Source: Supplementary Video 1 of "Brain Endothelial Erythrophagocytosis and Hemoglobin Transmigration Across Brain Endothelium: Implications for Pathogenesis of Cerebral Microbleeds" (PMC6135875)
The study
The authors put mouse red blood cells (RBC), treated with saline (PBS) or with the oxidative stressor tert-butylhydroperoxide (t-BHP), onto cultured mouse brain microvascular endothelial cells (bEND3 line), and ask how the two cell types interact. t-BHP exposes phosphatidylserine on the RBC surface and is used to mimic aged or injured RBC. The wider interest is the origin of cerebral microbleeds.

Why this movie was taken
It is the live-imaging part of the in vitro work. The text cites it for t-BHP-treated RBC; the dose is not stated. bEND3 cells and RBC share a well of a 6-well plate inside an incubator (37°C, 5% CO2), filmed with a LumaScope 720. Single greyscale transmitted-light view, no fluorescent marker. The yellow glow around a circle and the yellow arrow were added to highlight a region. Methods: one image every 2.5 min for up to 24 h, compiled at 3 frames per second; the time span of this clip is not stated and frames may be repeated. Scale bar 50 µm.

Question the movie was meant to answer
What happens over time between treated RBC and brain endothelial cells, especially in the highlighted region?

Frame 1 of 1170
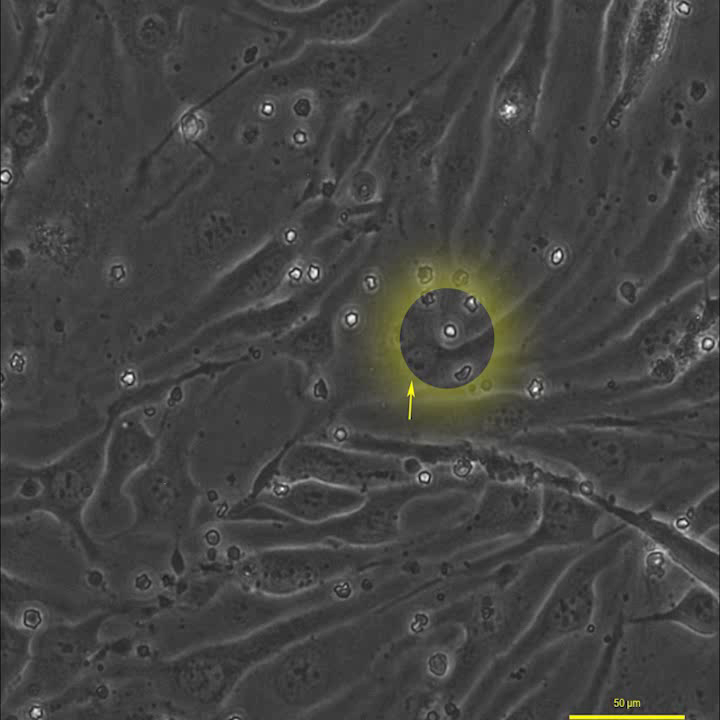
The bEND3 cells stand in for the lining of brain capillaries, where endothelial cells joined by tight junctions normally let red cells slide past without sticking. Here they lie as thin, elongated, overlapping sheets, their oval nuclei speckled with dense spots, probably the chromocentres typical of mouse cells. Mouse red cells, about 6 µm across and unable to crawl, are scattered over them with no flow to carry them off.

Oxidation by t-BHP damages the red cell's membrane and skeleton and moves phosphatidylserine to its outer face. In other systems, endothelial cells bind this lipid through receptors or bridging proteins and can engulf the cell that bears it. The experiment asks whether brain endothelium merely holds such red cells, or takes them in and perhaps moves them across.

At this moment many red cells are angular or crenated rather than smooth discs, consistent with oxidative injury, though the culture medium can also crenate them. Some are strongly refractile, while others are dark or faint, which could reflect depth, flattening or haemoglobin loss. In the highlighted region, a compact bright red cell lies near an endothelial margin, with several misshapen ones around it. One frame cannot tell resting from attached or internalised; later displacement, and how tightly each red cell follows endothelial movement, should help.

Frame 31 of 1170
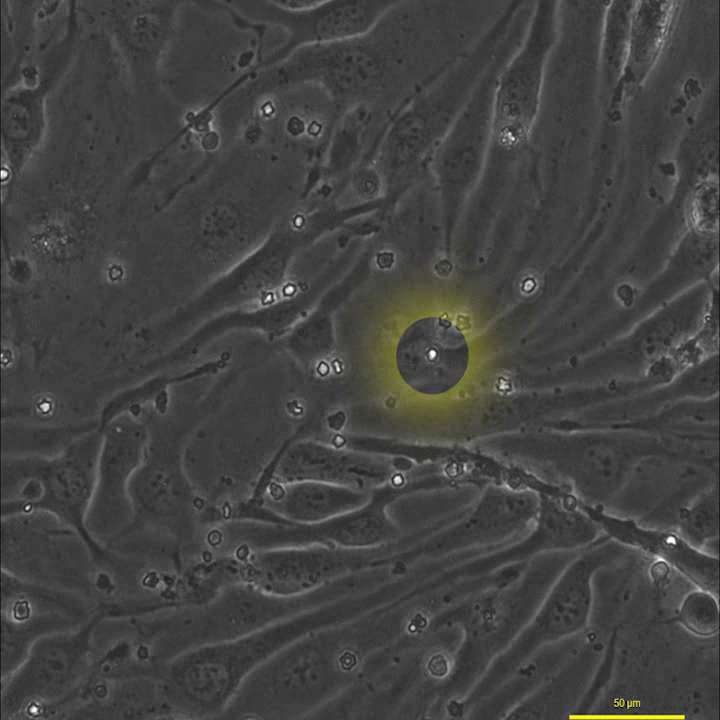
Most red cells are still only loosely held, and the endothelium has not visibly engulfed the highlighted one. That compact, refractile cell has shifted about 10 µm and now lies just beside an oval endothelial nucleus with dark spots, while misshapen neighbours changed places around it; one came almost into contact, then separated. Several distant red cells also moved, mostly the same way, one by over 30 µm, although nearby endothelial nuclei barely moved. Weak drift in the medium probably carries them, though motile endothelial edges could drag some. A few red cells stayed almost in place, so adhesion probably varies from cell to cell, perhaps with phosphatidylserine exposure.

The highlighted cell has lost no refractility, so nothing suggests uptake yet. The endothelium is nonetheless active: one cell near the lower right pulled in its tapering process and rounded up, as in mitotic entry or detachment; no division is visible yet. Each picture is held for about five frames, so at one picture per 2.5 min this interval lasts roughly 15 min, if no pictures were skipped.

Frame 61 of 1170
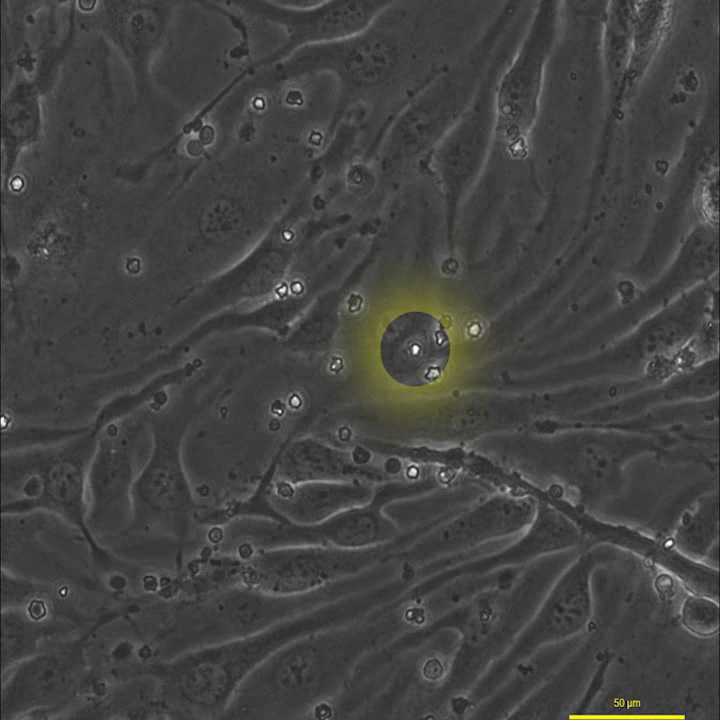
The highlighted red cell is gaining a hold on the endothelium, and it has done so over a nucleus, while its neighbours still roam. It travelled about 9 µm, mostly early, until it lay on top of the speckled oval nucleus it had been beside, then almost stopped; the nucleus's dark spots now show around its edge. Two crenated red cells on its right meanwhile moved roughly 30 µm toward it. A tether, perhaps through exposed phosphatidylserine, would explain the stop. It remains compact and fully refractile, with no visible sign of uptake, so it is probably on the cell surface above the nucleus.

Other contacts are clearly reversible: two red cells that had been side by side separated, and another kept flipping between dark and refractile profiles, as a loosely held, tumbling cell would. One dark, round red cell just above the group barely moved, so adhesion differs even between close neighbours.

Red cells left of the group moved mainly rightward while those on its right moved leftward, so a single uniform drift no longer fits; local eddies or pulling by endothelial edges are likelier. The rounded endothelial cell remains spherical and undivided.

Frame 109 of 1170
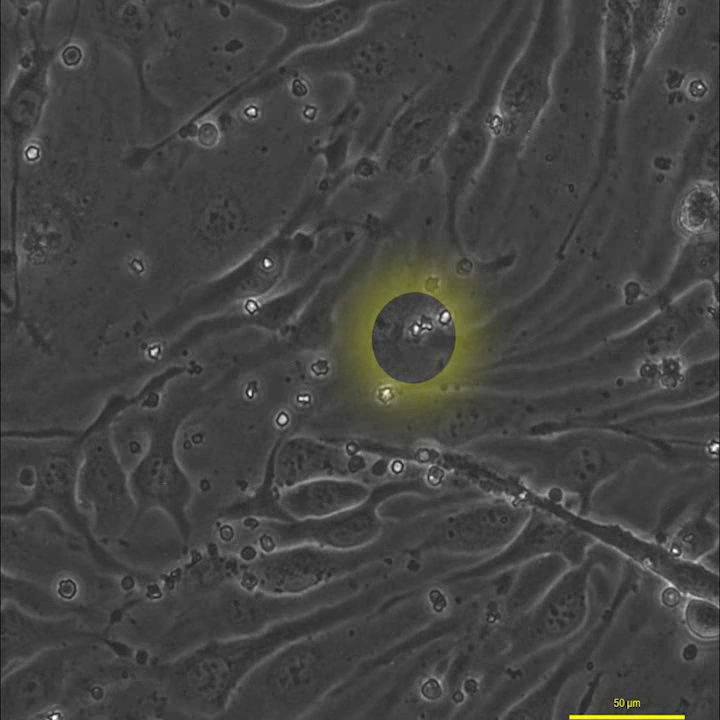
The highlighted red cell stays bound loosely enough to move, and it is gathering company rather than being engulfed. It held within about 3 µm for most of the interval, then shifted roughly 6 µm at the end while still compact and refractile, so its hold is either flexible or sits on an endothelial surface that itself moves. A crenated neighbour came alongside early and stayed within a few µm, and a third red cell closed in late. Red cell-red cell stickiness, which phosphatidylserine exposure can promote in other settings, could explain this, as could a shared adhesive patch or crowding by local currents.

Other contacts still fail. The red cell just below drifted about 20 µm away, and one of a pair to the left broke off and travelled over 30 µm while its partner stayed on the endothelium. By contrast, dark, smooth red cells along the thick endothelial process below moved only a few µm, consistent with firmer attachment, though uptake cannot be judged. The rounded endothelial cell remains undivided.

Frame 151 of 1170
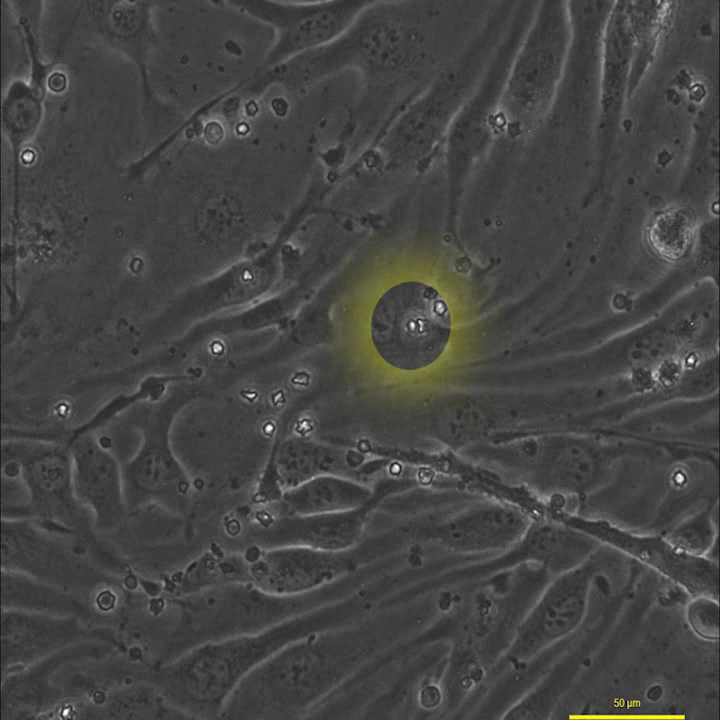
The highlighted red cell and its crenated companion now behave as one held pair, while the endothelium still shows no visible engulfment. They shifted only about 2 µm and stayed in contact, although their outlines kept changing as if they rocked on a flexible attachment. Both remain refractile. A third red cell swung away and came back within a few µm, and a darker fourth moved closer from above, so this patch of endothelium is probably adhesive or sheltered.

The medium is still moving: the red cell just below the group travelled nearly 40 µm left, fastest midway, and joined a loose cluster by another endothelial process. Another further left went about 45 µm the same way, while one at lower left moved rightward, supporting local eddies. Against that background, the pair's stillness favours a real hold, without identifying phosphatidylserine as the tether.

A bright red cell over an endothelial nucleus shifted roughly 10 µm, apparently with that cell, which suggests it is being carried, on or inside. The rounded endothelial cell is still undivided.

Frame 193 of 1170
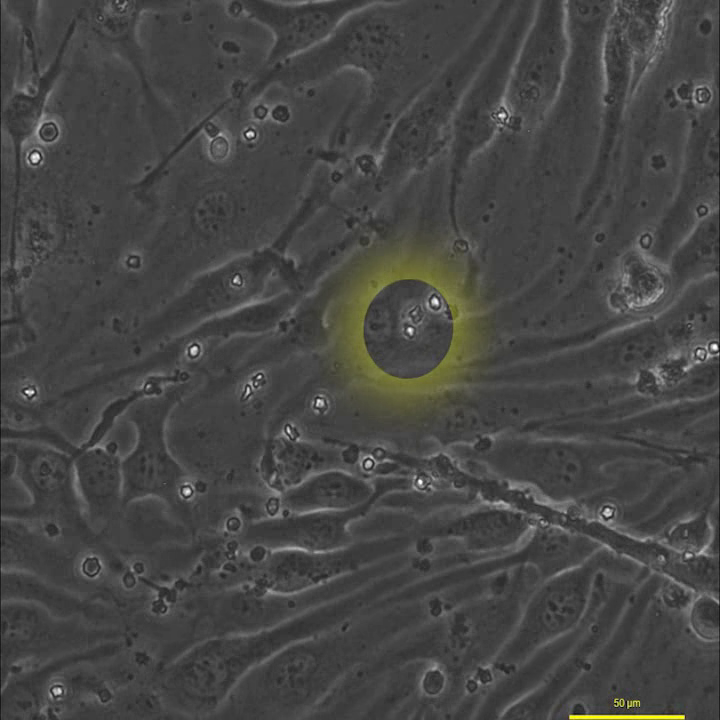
The highlighted red cell is keeping its hold on the endothelium, but its companion looks less firmly joined to it. The pair pivoted from side by side to a steeper line and opened from about 5 to 8 µm, while the highlighted cell shifted only about 4 µm. This weakens my earlier reading of one held unit and fits separate, flexible attachments. The third red cell stayed about 10 µm off and the darker fourth swung to its far side. All three refractile cells remain bright, with no visible uptake.

Elsewhere red cells both release and arrest. One left the loose cluster and travelled about 45 µm, while another drifted about 34 µm, then stopped beside the thick endothelial process, as if caught or sheltered there.

A granular, rounded cell, probably a loosely attached endothelial cell, shifted about 20 µm early on, became irregular and came to touch a nearly stationary dark red cell. Respreading or blebbing during death could explain its shape. The other rounded endothelial cell remains spherical.

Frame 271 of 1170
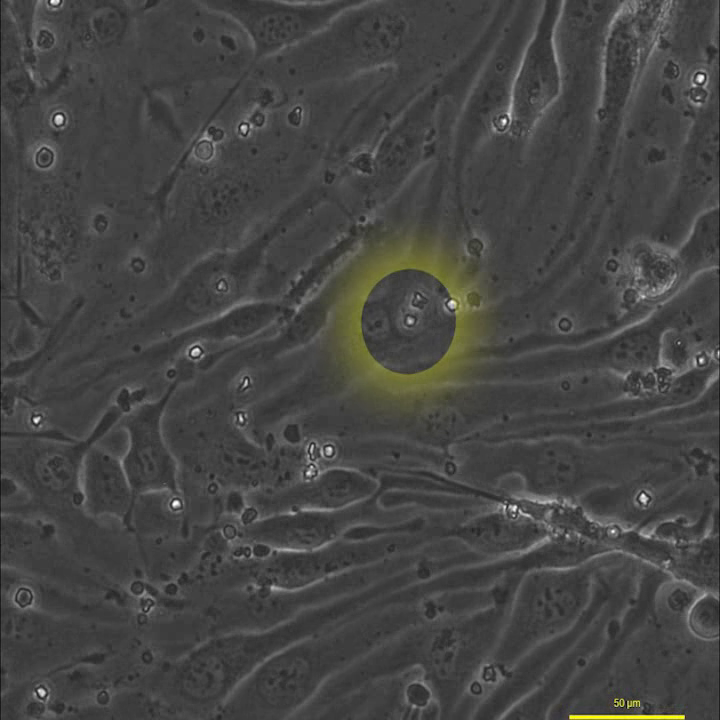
Moving endothelium is now clearly towing a red cell. The thick endothelial process below the highlighted group withdraws toward the lower right, its granular tail bunching up and leaving a thin strand behind, probably an actomyosin-driven rear retraction. A refractile red cell beside that tail stayed put until the withdrawal began, then travelled about 40 µm with it. Such matched timing and direction favour attachment over shelter from currents, though neither the tether nor uptake can be identified. Another red cell further along the process held still, then jumped about 15 µm away at the end, so other contacts still fail.

In the highlighted region, the compact red cell and its crenated companion shifted about 5 µm in the same direction, still separate. Both stay within the oval outline of the nucleus beneath them, so they share a moving endothelial surface. The highlighted cell's bright core has begun to dim, by roughly a quarter, while free red cells nearby keep theirs; tilting, flattening or early haemoglobin loss could all start this way. The third red cell repeatedly swung near and away, ending farther off, so its hold is weaker. Engulfment is still not visible, and the spherical endothelial cell remains undivided.

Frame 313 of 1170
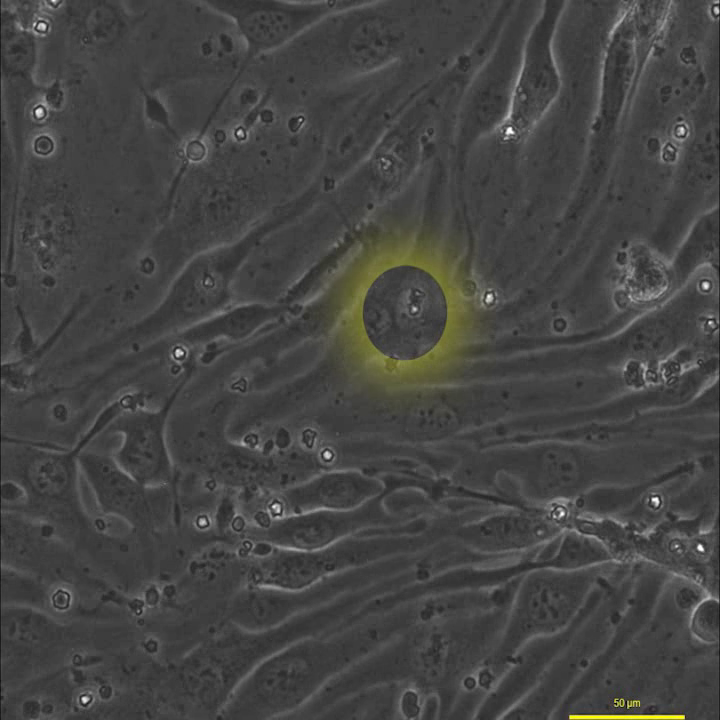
The highlighted red cell and its crenated companion keep their place on the endothelium while less firmly held neighbours leave. The two swung together, apart and together again, ending about 6 µm apart after roughly 10 µm, and the highlighted cell shifted only 5–6 µm. That fits short, flexible attachments to a shared endothelial surface. The highlighted cell's brightness flickers and it now looks duller, but this is not yet distinguishable from tilting, so uptake remains unproven. The third red cell briefly swung nearer, then drifted about 16 µm away, and the darker fourth floated off by over 40 µm. Their departure weakens my suggestion that this whole patch is sheltered or uniformly adhesive.

The retracting endothelial tail pulled its red cell another 20 µm or so, slowly and then in a final larger step, leaving it on the thinning strand at the tail's tip. Continued co-movement strengthens the case for real attachment. By contrast, the trio of refractile red cells above the spindle-shaped cells dispersed. The spherical endothelial cell is still undivided.

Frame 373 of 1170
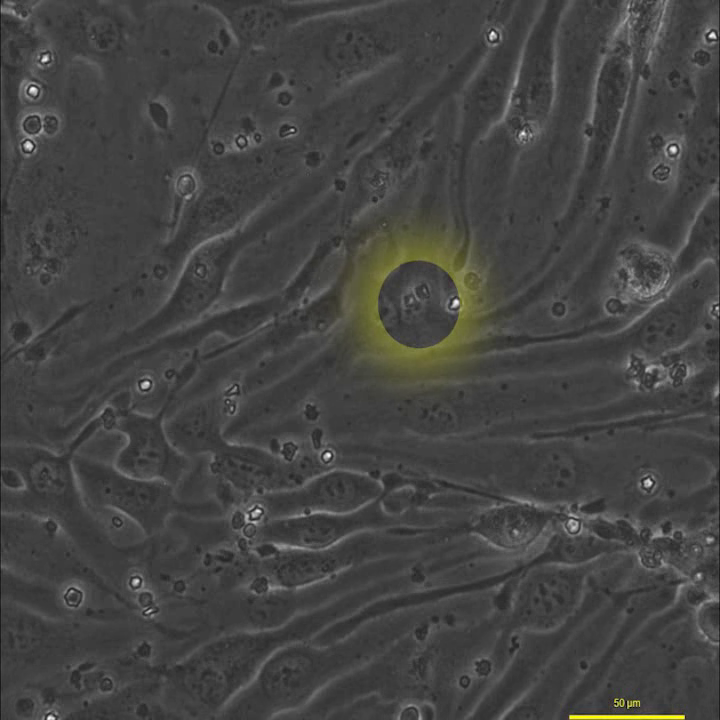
The highlighted red cell keeps its hold and is changing state. It shifted only about 4 µm and stayed 6–7 µm from its companion, but its bright core roughly halved midway and stayed low, with the companion dulling late, so both now show angular outlines without the earlier glare. The third red cell, still bright and mobile, returned from about 30 µm to roughly 8 µm from the companion, then swung back to about 14 µm, so the loss is confined to the held pair. Flattening against the endothelium, haemoglobin loss or early uptake could all cause it, but no engulfing rim is visible; the oval around them is the outline of the nucleus below, whose dark spots show beside them.

A dark red cell to the right crept steadily about 6 µm, unlike its jumping refractile neighbours, which suggests the endothelium is carrying it. The towed red cell moved another 8 µm or so, mostly early, as the tail broke into granular lumps. Beside it an endothelial cell shortened, thickened and rounded into a bright-edged lens, which is how an attached cell looks as it enters mitosis. The spherical cell remains undivided.

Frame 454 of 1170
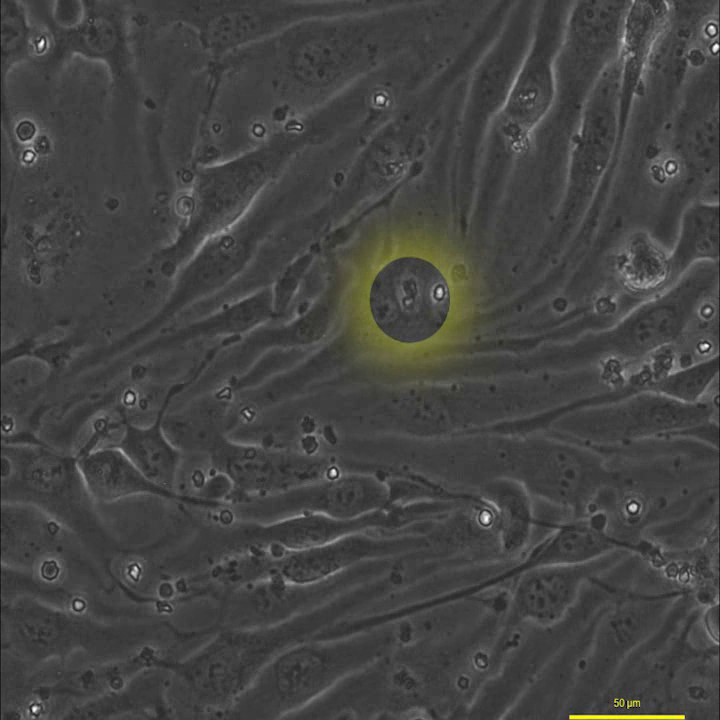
An endothelial cell divides beside the towed red cell. The cell that had rounded up cleaves into two bright-edged daughters early in the interval, and the daughter next to the red cell then respreads as a crescent. The red cell stayed beside that daughter through cleavage, then moved nearly 40 µm back over it, opposite to the earlier towing, so its hold was transferred to the new cell's moving surface or briefly released. The endothelium here is alive and proliferating.

The highlighted red cell and its companion remain over their nucleus, with no visible engulfing rim. They pivoted from an oblique pair to one above the other, opened to roughly 10 µm and closed again to about 7 µm. The highlighted cell brightened briefly midway, then returned to the same low level, so tilting explains the flicker but not the lasting dulling, which flattening, haemoglobin loss or uptake could produce. The companion stayed dark. The third red cell stayed bright and swung between about 9 and 13 µm from the companion, as if loosely tethered.

A distant bright red cell drifted over 50 µm, while two dark ones right of the group moved only a few µm, keeping the contrast between loose and firm contacts.

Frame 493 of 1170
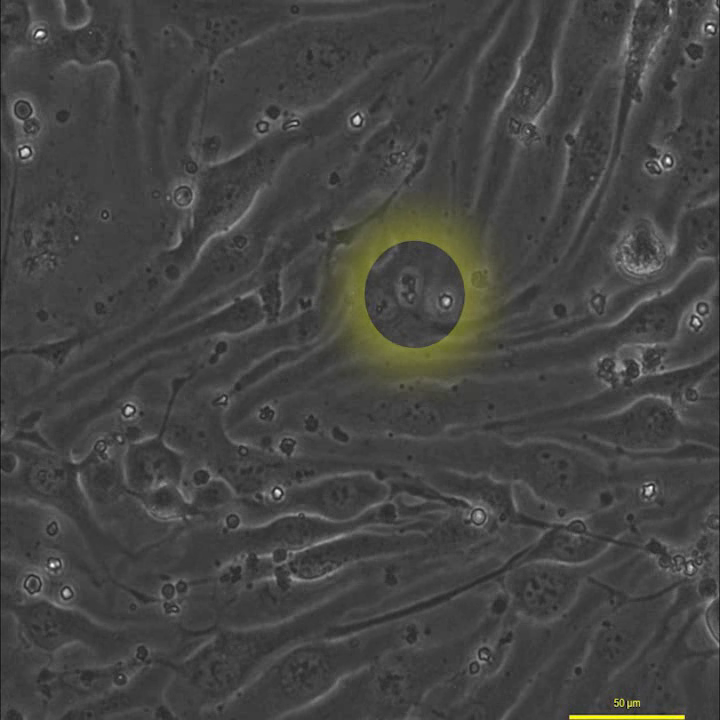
A second endothelial cell divides. At lower left, a triangular cell rounds into a bright-edged sphere, cleaves in two at about mid-interval, and the daughters move apart, one already flattening while the other stays rounded. Cultured endothelium normally detaches partly and rounds to divide, so such rounding need not mean injury.

The highlighted red cell and its companion now look more firmly held. They stayed about 7 µm apart, shifted together by only about 2 µm, and stopped the wide pivoting of earlier intervals. Both grew duller still, whereas the third red cell stayed bright and swung through roughly 9 µm, ending about 16 µm away. Tighter, flatter contact would explain this, as would haemoglobin loss or early uptake. The pale oval around the pair resembles the outline of the spotted nucleus next to it, and is best read as the nucleus they lie over, not as an engulfing rim.

The formerly towed red cell moved only about 3 µm while the daughter cell beside it spread, which favours a transferred or renewed attachment over simple release. Loose contacts persist elsewhere: a refractile red cell above a spindle-shaped endothelial cell drifted about 26 µm in steps, while a dark one right of the highlighted group moved about 2 µm.

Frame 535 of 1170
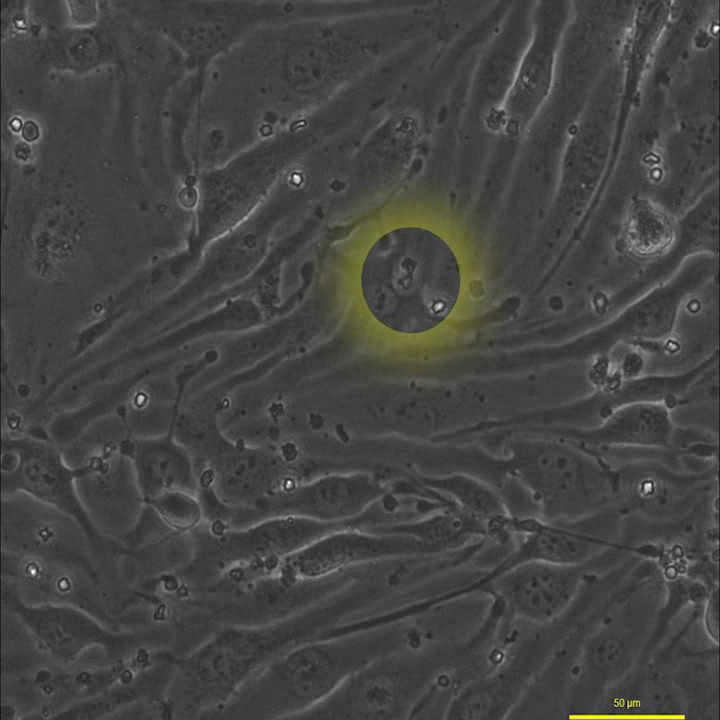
The formerly towed red cell abruptly loses its contents or its optical density. It was round and strongly refractile, then within a few pictures became a pale ring and afterwards a small dark body, still beside the endothelial cells that had held it. Such a fast change, with no membrane seen closing over it, fits lysis and haemoglobin loss better than slow flattening, though it could also have been covered. It shows that a dull red cell is not by itself an engulfed one.

The endothelium is probably carrying the highlighted red cell and its companion. They moved together by about 6 µm, gradually rather than in jumps, stayed about 7 µm apart, and kept a nearly constant 16–17 µm from the neighbouring nucleus. A dark red cell just to their right moved a few µm the other way, so whole-field drift cannot explain this. Their dulling continued slowly over tens of minutes, unlike the towed cell's sudden loss. They still lie within the outline of the nucleus beneath them; without depth I cannot tell whether they sit on the cell or inside it.

The third red cell is a useful contrast. Still bright, it swung in to about 9 µm from the pair, out to nearly 28 µm, then part-way back, and the pair did not follow.

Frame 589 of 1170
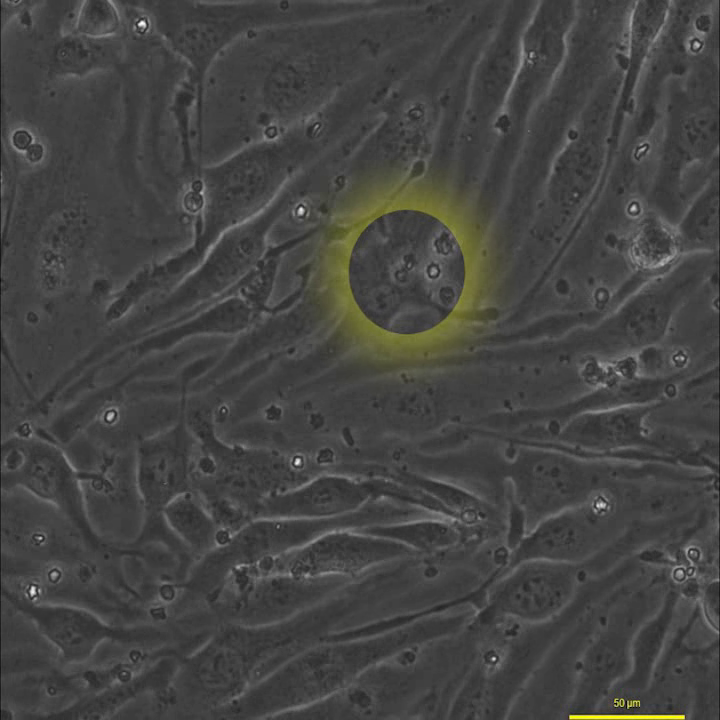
The highlighted red cell and its companion stay anchored over their endothelial nucleus while looser red cells gather around them. The pair shifted only about 3 µm and remained 5–8 µm apart, still dull. The bright third red cell climbed about 15 µm alongside it, fastest at the end, and a crenated red cell arrived from above, covering at least 30 µm. Neither displaced the pair. Eddying medium probably delivers these cells, and stickiness between red cells could help, but they are not yet touching the pair. The nuclear outline around the pair is still there, only fainter, and no endothelial cup is seen closing over them.

The dark red cell to the right jumped roughly 8 µm early, then settled nearer the third cell, so my link between dullness and firm attachment was too simple. Another dark one farther right crept about 7 µm.

Toward the lower right, an endothelial cell lost the long strand that had reached a red cell cluster, probably by retraction or breakage. The red cells there loosened and shifted but stayed nearby.

